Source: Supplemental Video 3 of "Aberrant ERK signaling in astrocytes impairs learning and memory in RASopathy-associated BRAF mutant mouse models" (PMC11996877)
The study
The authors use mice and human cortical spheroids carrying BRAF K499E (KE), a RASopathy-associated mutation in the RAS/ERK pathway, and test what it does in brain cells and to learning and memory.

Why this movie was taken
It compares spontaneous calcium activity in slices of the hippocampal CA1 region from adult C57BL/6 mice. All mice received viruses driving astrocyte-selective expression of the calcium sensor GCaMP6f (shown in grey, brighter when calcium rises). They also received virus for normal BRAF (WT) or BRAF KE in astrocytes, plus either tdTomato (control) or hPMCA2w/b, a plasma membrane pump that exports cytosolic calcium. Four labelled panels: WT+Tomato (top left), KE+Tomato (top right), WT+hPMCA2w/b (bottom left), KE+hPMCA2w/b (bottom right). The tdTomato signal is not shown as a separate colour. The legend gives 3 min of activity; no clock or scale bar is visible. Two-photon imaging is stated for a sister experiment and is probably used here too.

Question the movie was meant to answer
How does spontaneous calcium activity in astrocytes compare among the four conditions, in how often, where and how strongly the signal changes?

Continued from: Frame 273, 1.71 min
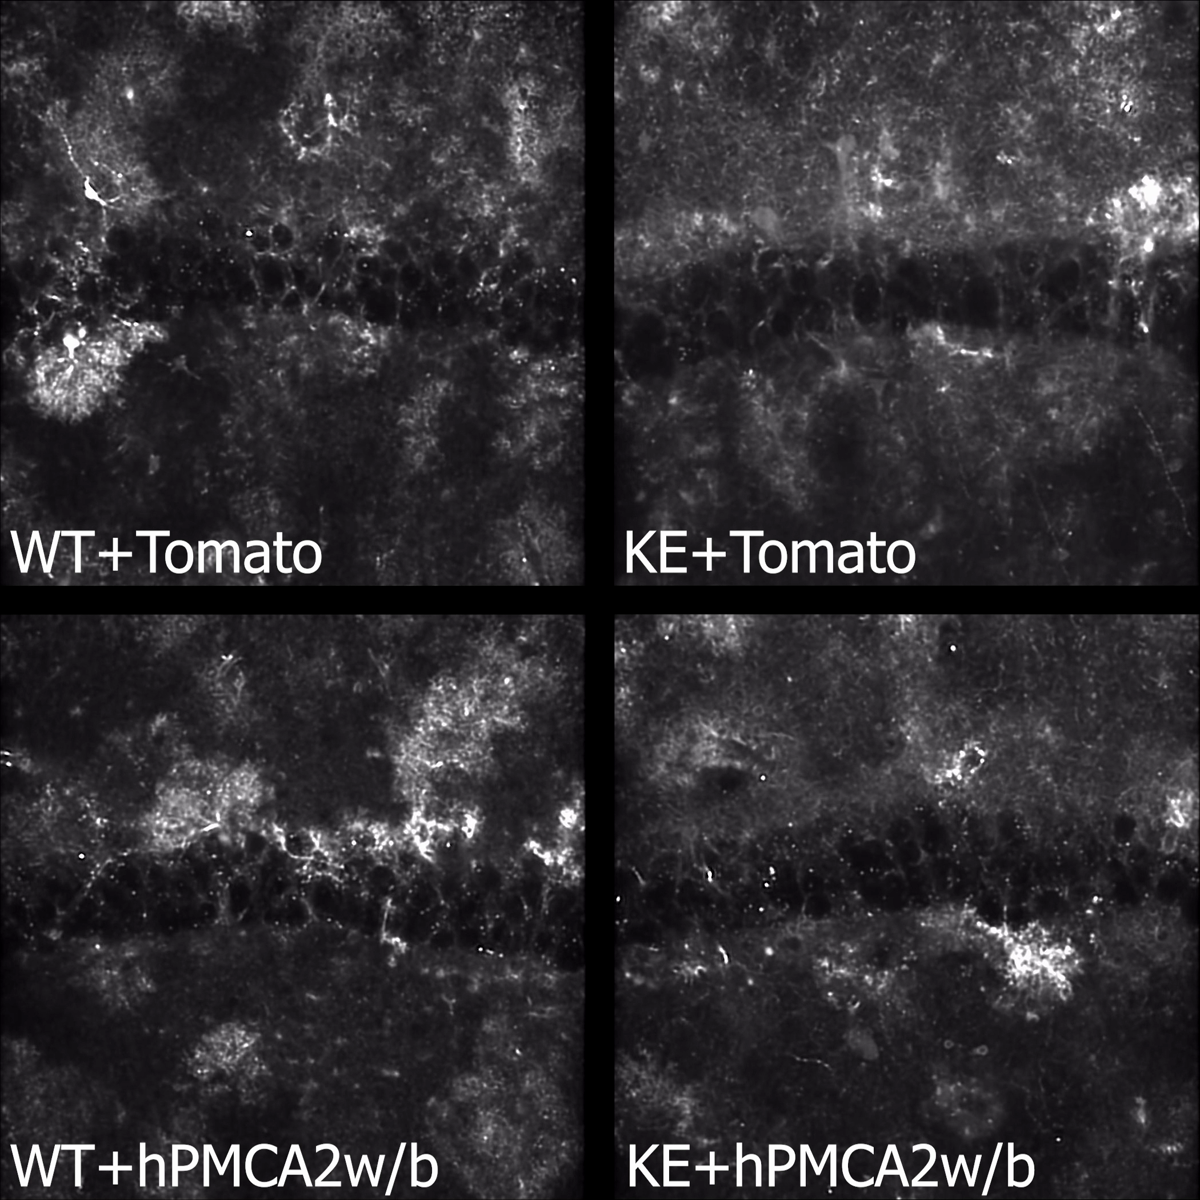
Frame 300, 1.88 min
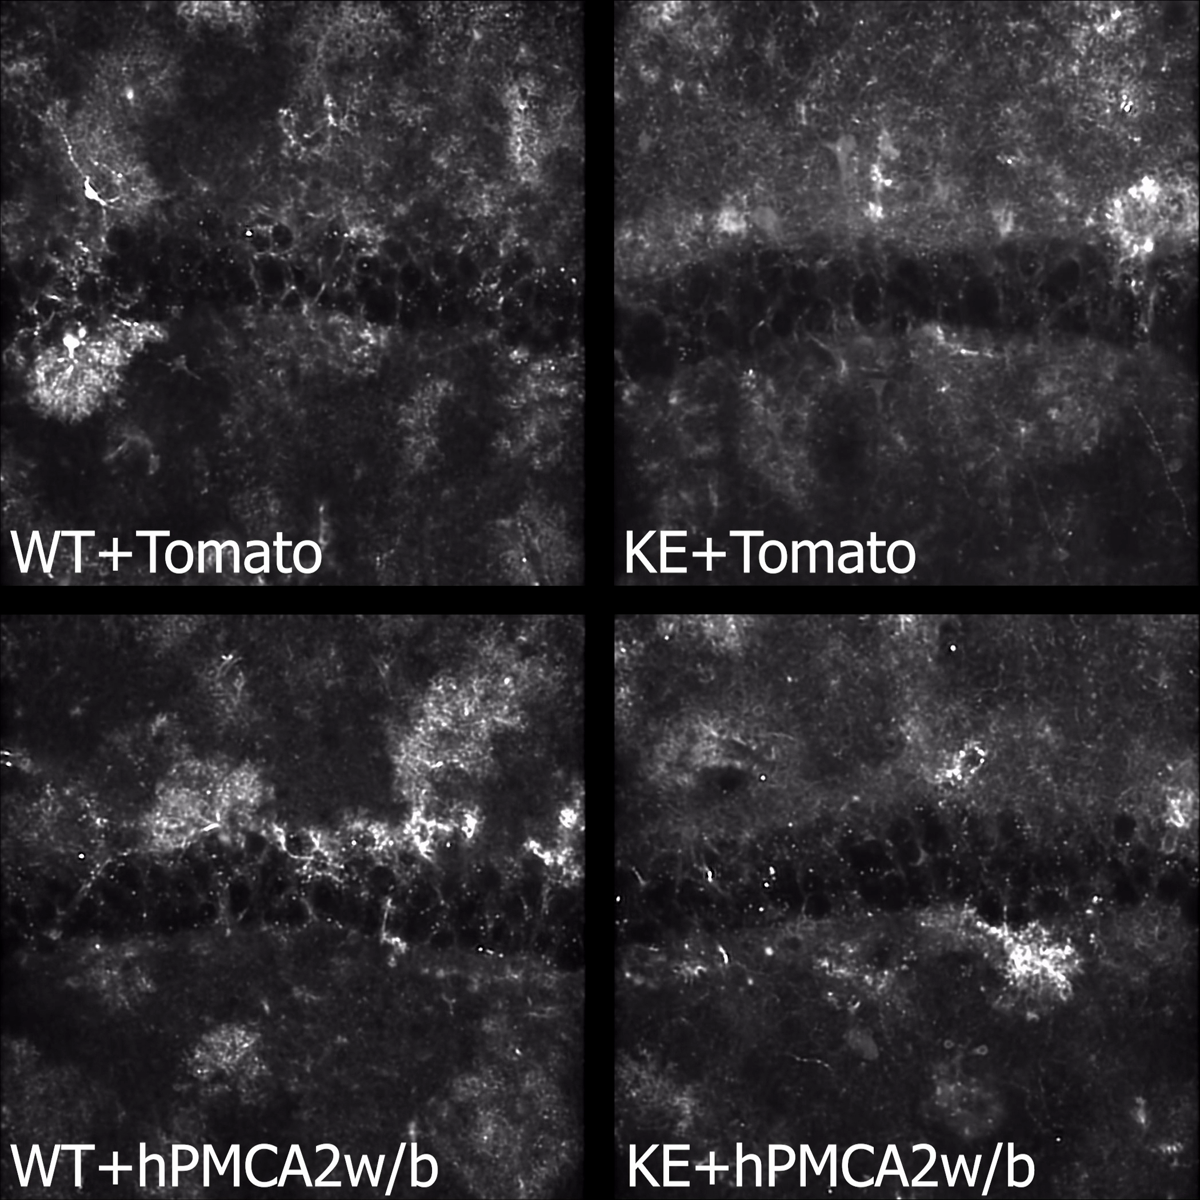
Calcium in the KE+Tomato cluster is redistributing from its core toward the surrounding arbor. The brightest compact parts weaken over the interval while the bushy branches around them stay bright or strengthen slightly, leaving a ring-like territory with a dimmer centre. Outward spread or longer release in the arbor would both do this. The process in the pyramidal layer, including the distal site that had just fired, fades mostly in the second half. That site therefore did not restart the core.

Along the same border, a focal site far from the cluster switches on within about five seconds and holds. The group of spots in the neuropil extends toward the cell layer, probably as release recruits an adjoining branch, while the second group beside it fades. A small spot nearer the cluster appears late. At the far border, the thin process slowly clears.

In WT+Tomato, the long local event declines further as a faint patch far from the layer on the opposite side begins to rise. Both pump panels show no clear new event.

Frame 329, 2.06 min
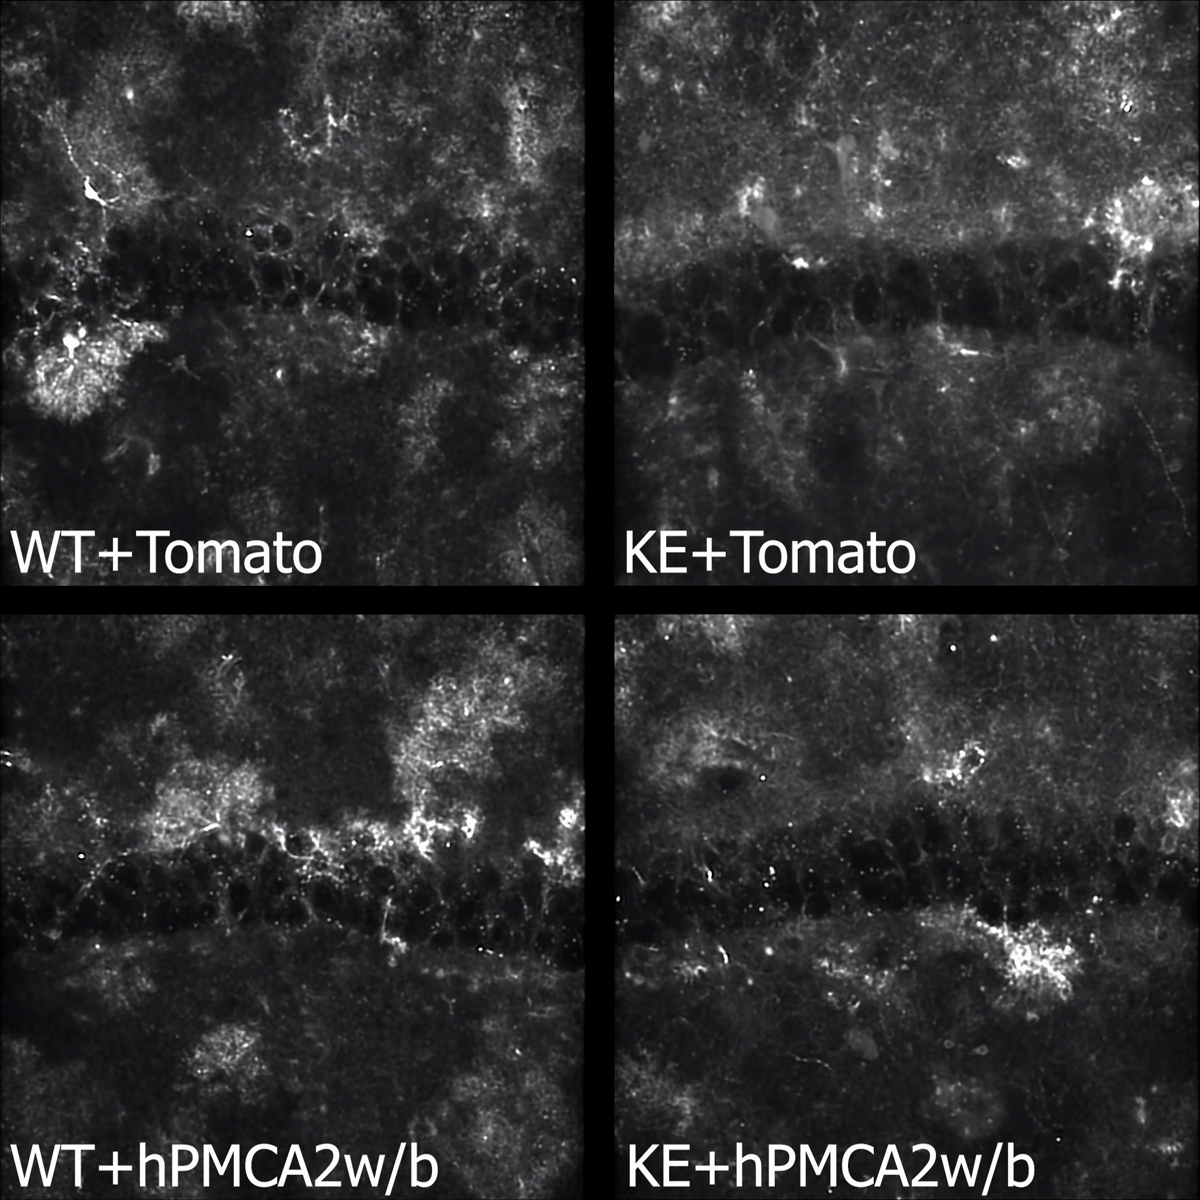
Calcium activity in the KE+Tomato astrocytes is now reaching into the pyramidal layer again. Just inside the first border, well away from the cluster, a short process among the neuronal cell bodies starts faintly, becomes intense over about four seconds and stays high, a rise steep enough to suggest regenerative release, perhaps with membrane influx. As it begins, the focal site on the nearby border fades and a branched site deeper in the neuropil brightens. Calcium or IP3 may have spread from that focal site in both directions, but no continuous front joins them.

The cluster keeps its ring-like territory, and the branches at its layer-side edge brighten, with a process among the cell bodies following at the end. Core-side activity here precedes the process, the reverse of the order in the first event. The neuropil group fades, and the small spot near the cluster peaks and clears. At the far border, the thin process stays bright instead of finishing its decline, and a neighbouring process brightens modestly.

WT+Tomato retains its weak local event. In KE+hPMCA2w/b, the neuropil next to the ring begins to brighten again in the last few seconds, and WT+hPMCA2w/b shows no clear large event.

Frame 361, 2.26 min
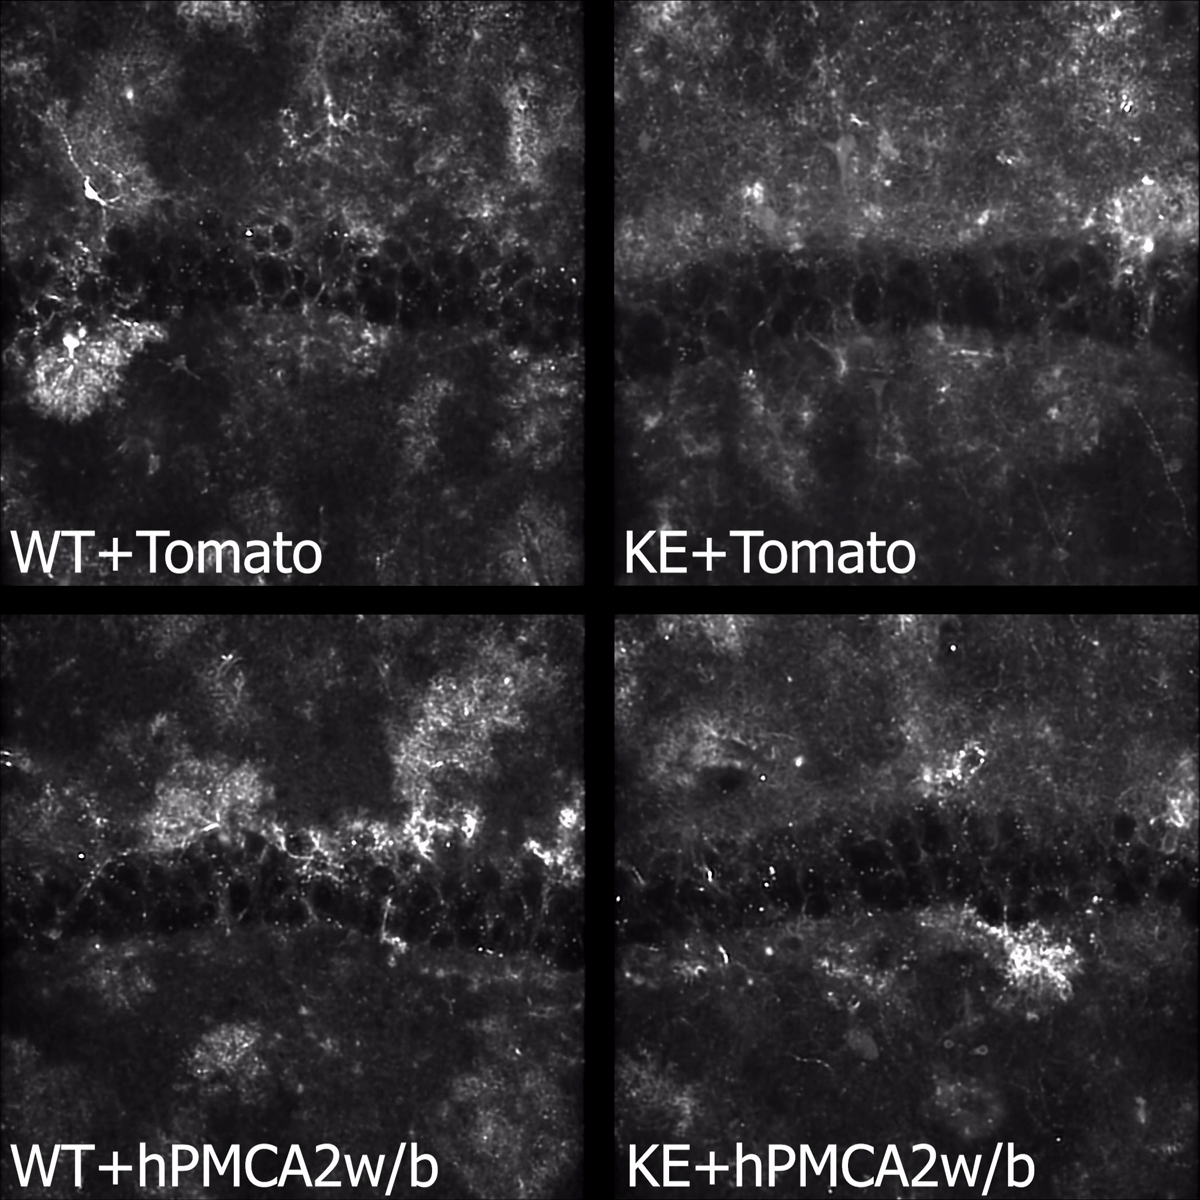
Clearance now dominates in the KE+Tomato astrocytes, although new microdomains still fire. The intense process just inside the pyramidal layer fades over about ten seconds, and midway its remaining signal sits nearer the border. That fits calcium shifting into an adjoining branch while the process clears, or release simply lasting longer there. The branched site in the nearby neuropil dims slightly and then holds.

In the cluster, the process reaching among the cell bodies peaks within about two seconds and then weakens over about six. The compact spot at its base stays bright throughout, so this brief rise in the process neither follows nor triggers a visible change there. The two compartments can therefore run separately.

Late on, a small site switches on along the border between these areas, and another deeper in the neuropil. The far-border process finally dims.

WT+Tomato keeps its weak local event, with one spot rebrightening. KE+hPMCA2w/b has one of its clearest events: neuropil beside the ring brightens by about a third, and activity moves a short way to an adjoining spot several seconds later. A second site near the cell layer flashes briefly. Pump-panel astrocytes can thus still recruit neighbouring branches. WT+hPMCA2w/b shows only slight flicker.

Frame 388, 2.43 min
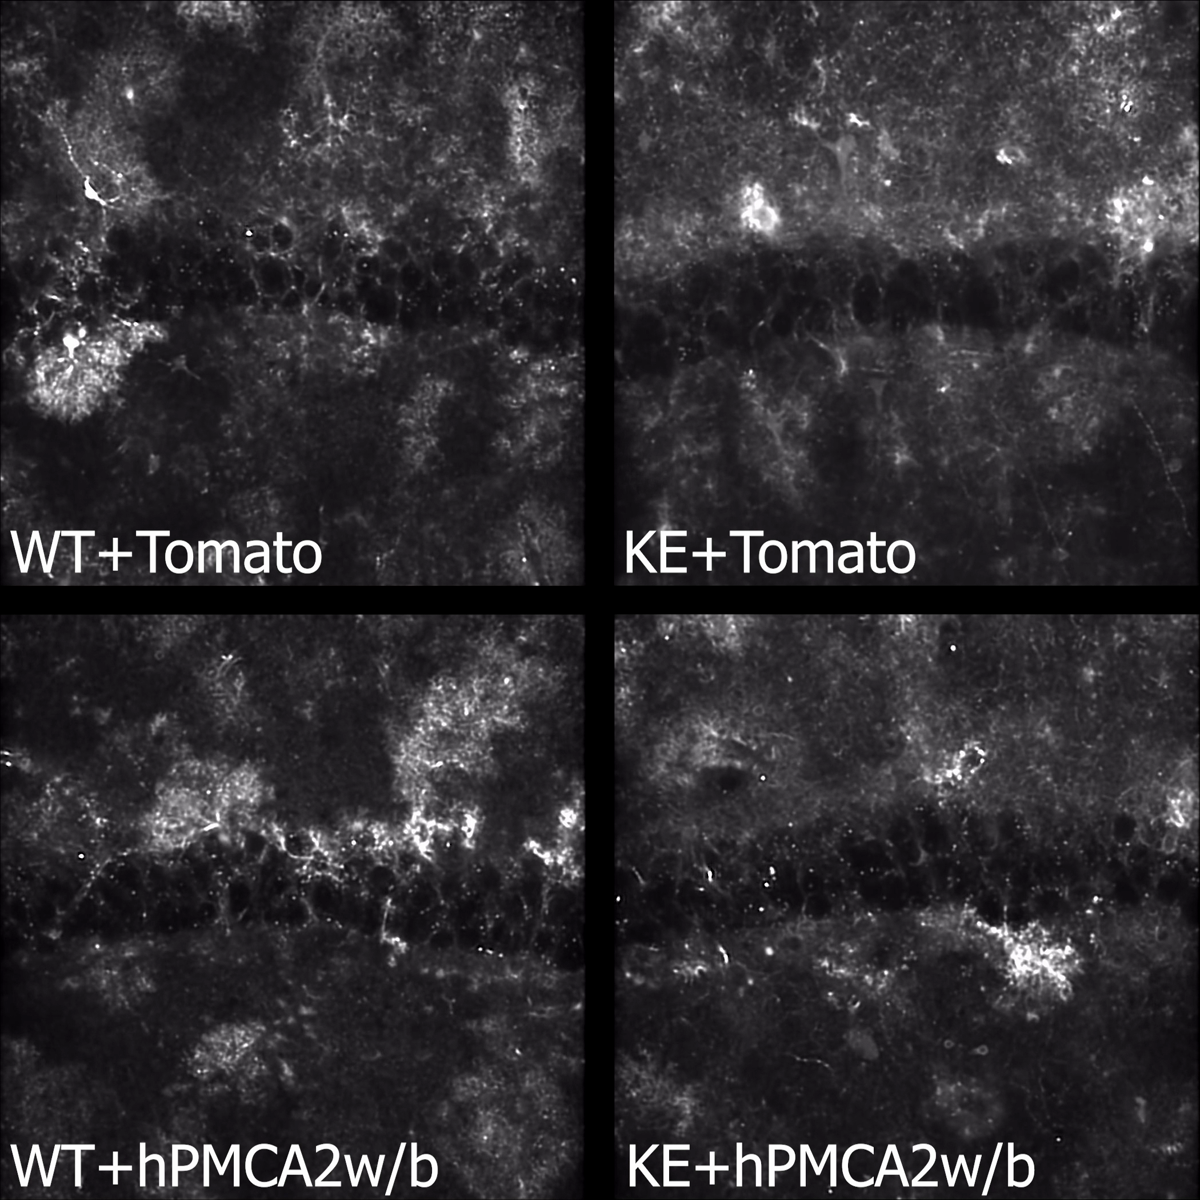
A new domain ignites in the KE+Tomato astrocytes, well away from the cluster. A compact patch just outside the first border, already faintly active, brightens sharply over the last three or so seconds and fills a lobed area, possibly a soma with thick branches. The acceleration suggests calcium-induced release through IP3 receptors after a slow build-up, though a wave entering from another focal plane could look similar.

In the cluster, a compact inner patch ignites and fades within about ten seconds, while the spot at the layer-side base hardly changes. A distal site in the pyramidal layer rises at about the same time and peaks slightly before the inner patch. This does not show outward spread, and the two may simply be separate sites. A patch just deeper in the neuropil brightens with them.

Farther from the layer, one small site grows and persists as another appears late. The border spot between these areas dims, and so does the thin far-border process.

In WT+Tomato, the local event weakens again. In KE+hPMCA2w/b, the event beside the ring clears. In WT+hPMCA2w/b, fine processes beside a bushy territory brighten late, a small event and far weaker than the new KE+Tomato domain.

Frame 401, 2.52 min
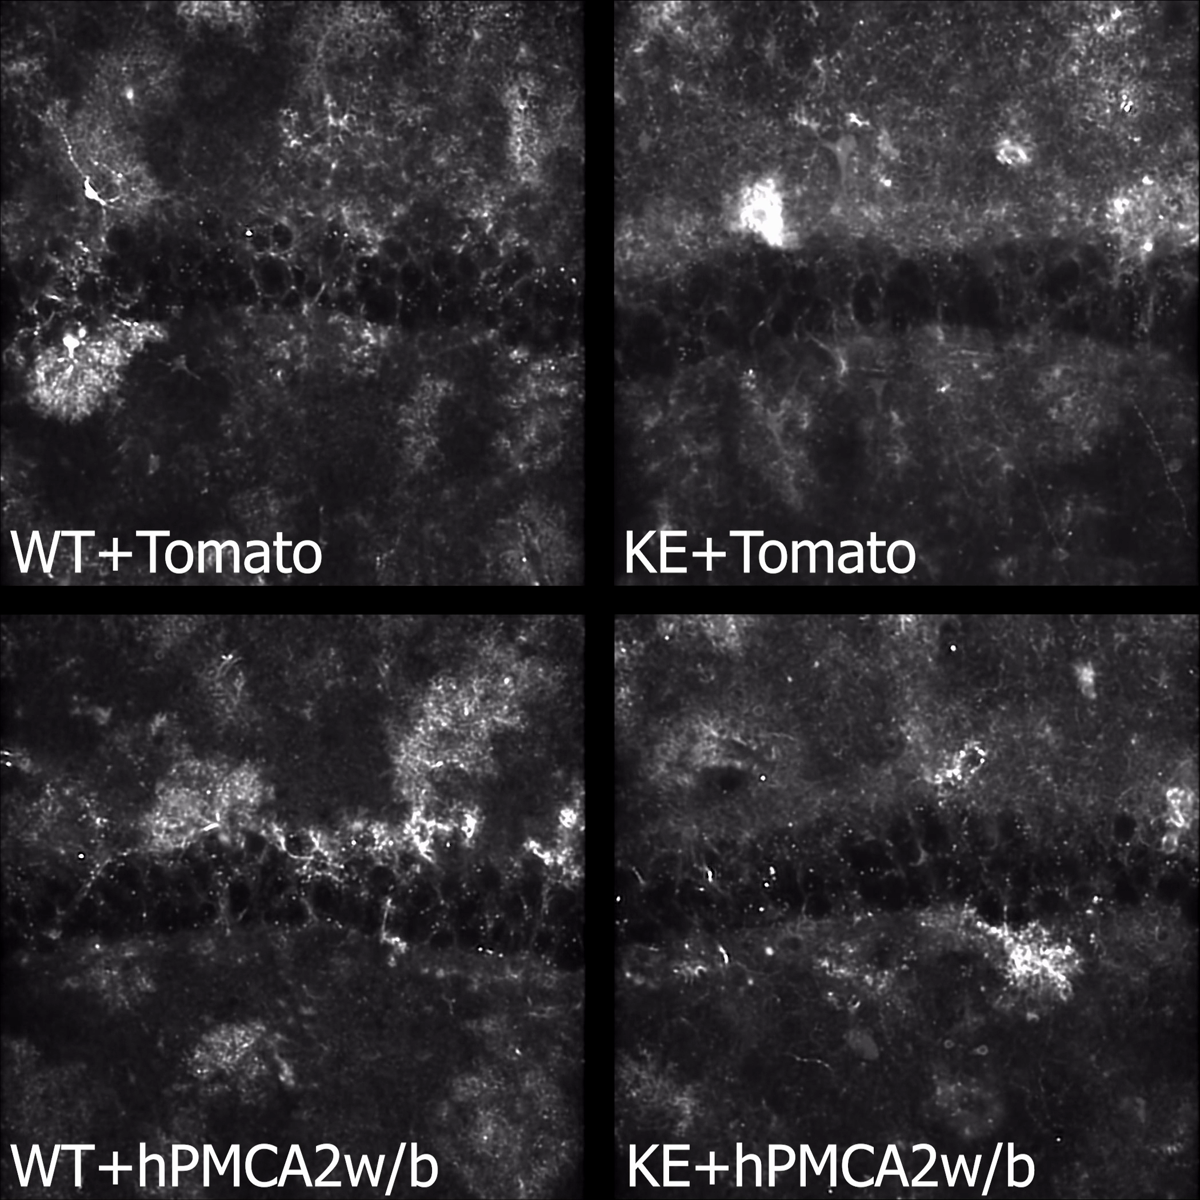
The domain that ignited in KE+Tomato is recruiting more of its own arbor. The lobed patch outside the first border starts with a dimmer centre, fills in and spreads until it reaches the pyramidal layer, doubling its bright area in about five seconds. Its edge advances less than one neuronal cell-body width in that time, so release sites in adjoining branches are probably being recruited stepwise. Slow build-up in already loaded branches could look the same.

Deeper in the neuropil, the small persistent site also enlarges and opens into a ring. Its astrocyte branches may surround an unlabelled structure, though a capillary is only one candidate. Meanwhile the cluster weakens modestly, so these domains are not synchronised.

KE+hPMCA2w/b shows another clear local event: a small neuropil patch, faint at first, brightens and elongates within a few seconds. Even with the pump present, KE astrocytes can still generate focal calcium rises. WT+Tomato shows slight flicker around its earlier event and one small site rising elsewhere. In WT+hPMCA2w/b, the processes beside the bushy territory reach their peak, so this panel too has a local event.

